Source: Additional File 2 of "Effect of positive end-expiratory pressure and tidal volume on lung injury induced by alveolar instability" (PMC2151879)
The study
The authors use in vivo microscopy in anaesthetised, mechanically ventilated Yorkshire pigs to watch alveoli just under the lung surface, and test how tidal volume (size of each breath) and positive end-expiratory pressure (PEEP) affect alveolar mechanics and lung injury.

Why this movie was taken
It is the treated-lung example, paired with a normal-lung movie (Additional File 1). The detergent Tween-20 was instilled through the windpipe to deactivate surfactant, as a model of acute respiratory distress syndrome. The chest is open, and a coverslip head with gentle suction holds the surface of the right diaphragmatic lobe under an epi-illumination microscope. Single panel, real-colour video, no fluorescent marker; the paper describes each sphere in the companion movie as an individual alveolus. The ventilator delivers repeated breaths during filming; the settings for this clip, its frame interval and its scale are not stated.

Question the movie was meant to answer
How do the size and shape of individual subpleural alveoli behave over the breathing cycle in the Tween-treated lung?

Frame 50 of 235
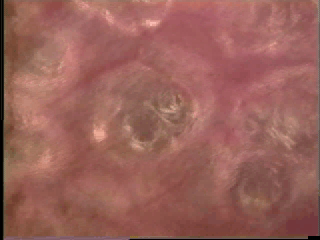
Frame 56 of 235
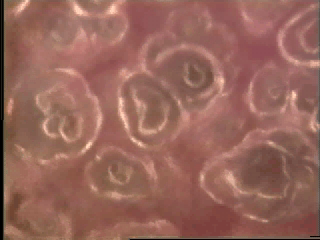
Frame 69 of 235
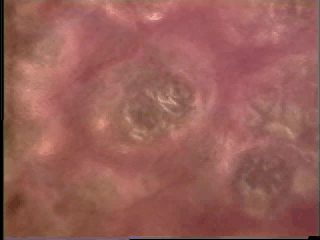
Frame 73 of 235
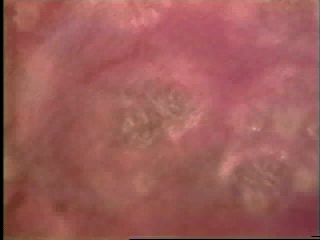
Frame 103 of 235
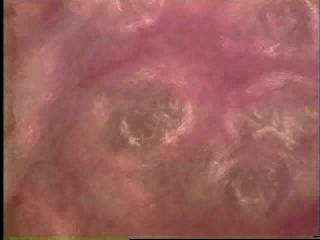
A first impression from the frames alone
Two nearby alveoli swap open and closed states between inflation and deflation. Seen: during inflation the alveolus below the pair is open with an inner loop while the left-hand one is still faint or partly filled (frames 54 and 164). During deflation the left-hand one keeps a rim while the other has faded (frames 67 and 121). The order recurs in every complete breath. Inference: one shared pressure threshold with one ranking cannot produce this. The left site could lag behind a narrow or liquid-lined airway, or have a higher opening and lower closing pressure than its neighbour. A lag would also create conditions for gas to move between alveoli early in deflation (pendelluft), which is not seen directly.

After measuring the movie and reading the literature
Neighbouring alveoli sharpen and fade in different orders
In an injured pig lung, a small alveolus loses its sharp rim before its larger neighbour in every breath as the lung empties, but its dull outline stays and often sharpens again, so the movie does not show the two swapping open and closed states.

The deciding tests cannot be run: there is no airway pressure and no depth, and my colour measures of gas failed. What follows concerns visible rims and outlines of two sites in one movie.

In this detergent-treated pig lung, a small alveolus below the central pair was said to open before, and close before, its large left neighbour. The stills are described correctly: at frames 54 and 164 the small one has an inner loop while the left is a smaller faint disc; at 64-67 and 119-121 the left keeps its rim and the small one has lost it.

On deflation the small rim fades first at half-maximum in 5 of 5 breaths, by 1.1-2.5 frames of a 55-frame breath. On inflation the order is less firm. A first lag of 3.5 frames came from a neighbour's rim in the window. In the clean window the left is later at 65% in 4 of 4 (0.5-0.9 frame) and at 50% in 4 of 4, but earlier at 20% in 4 of 4; in core windows it is earlier at 35% in 4 of 4 and split 2 of 4 at 50%. Some readings favour the first reader: a 1.7-2.6 frame left lag at 35% in 3 of 4 clean-window breaths, and the first 20% crossing on deflation, small first in 4 of 5 or 5 of 5.

Losing a rim is not shown to be closing. The small site's dull disc stays in view in 5 of 5 deflations, and in 4 of 5 its sharpness dips and then rises again while the lung is still emptying. Passing through focus fits that better than collapse, although bright neighbouring tissue may add to it. On inflation the left patch is visible no later than the small one in 4 of 4, soon with its own loop. So the argument that one ranking cannot produce this does not hold.

A real delay at the left site may remain: it is smaller at 54 than at 64-66 and expands in a step. Whether liquid, airway or threshold causes this is untested. One rigid tilt explains little (10% and 7%); local lifting is open. No opposed growth was seen, but areas could not be tracked, so pendelluft is unsupported rather than ruled out. The normal-lung movie cannot test order.

The paper cites the movie for recruitment/derecruitment and measures only breath extremes. Asynchronous alveoli after Tween and mismatched opening and closing are in print. I score it low.

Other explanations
1) Real delay or different opening and closing pressure at the left site (about 25%). For: late abrupt full expansion (54-55, 109-110), later rim loss 5 of 5. Against: early left disc 4 of 4. Lag and threshold cannot be separated without pressure.
2) Focus or tilt alone, without real size lag (about 15%). For: small fades with little loss of extent, and rebounds. Against: one rigid tilt explains only 10% and 7% of the timing map; the left rim diameter itself changes. Local lifting remains possible.
3) Pendelluft (under 3%, within rival 1): both shrink from about frame 63; no opposed size change seen, but no site area could be tracked reliably, so this is not excluded by measurement.
4) Splice or repeat artefact: rejected; no duplicate frames.

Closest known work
Nearest opened: PMC7145899 (opened), a review reporting Tabuchi et al. 2016: asynchronous alveolar ventilation with pendelluft, stunning and reversed ventilation, including after Tween instillation. Same: Tween model, subpleural neighbours out of step. Differs: mouse, window without suction, no recruitment/derecruitment observed. The original was not found.
PMC7895928 (opened): injured rabbit lung, synchrotron; disparity in opening and closing times and pressures within a breath. Differs: no single-alveolus pairs.
PMC10654632 (opened): model with opening and closing pressures and time-dependent trajectories.
PMC7105828 (opened): review; airway width and surface tension make reopening asymmetric.
PMC2206429 (opened): same group, rat; no order in the passages read.
Left as new: only that one pair of pig alveoli differs by 1-2.5 frames in rim loss on deflation.

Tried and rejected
Contaminated small-site window, replaced. My first draft's point that left leads at 20% on inflation partly reflects bright tissue above it (left_topHaze rises at 49.1, 104.0, 158.9, 213.0); without that strip left still leads by first crossing in 4 of 4 (49.9, 105.3, 160.0, 214.6), in the core window in 4 of 4 but by only 0.3-0.6 frame. Colour indices failed (small-site closed SD 0.52 of range, sign reversed; a check noisy). Colour segmentation merged with border and neighbours; left areas unused, small areas only rough. Template matching lost lock outside the plateau. Single-plane tilt fit poor.

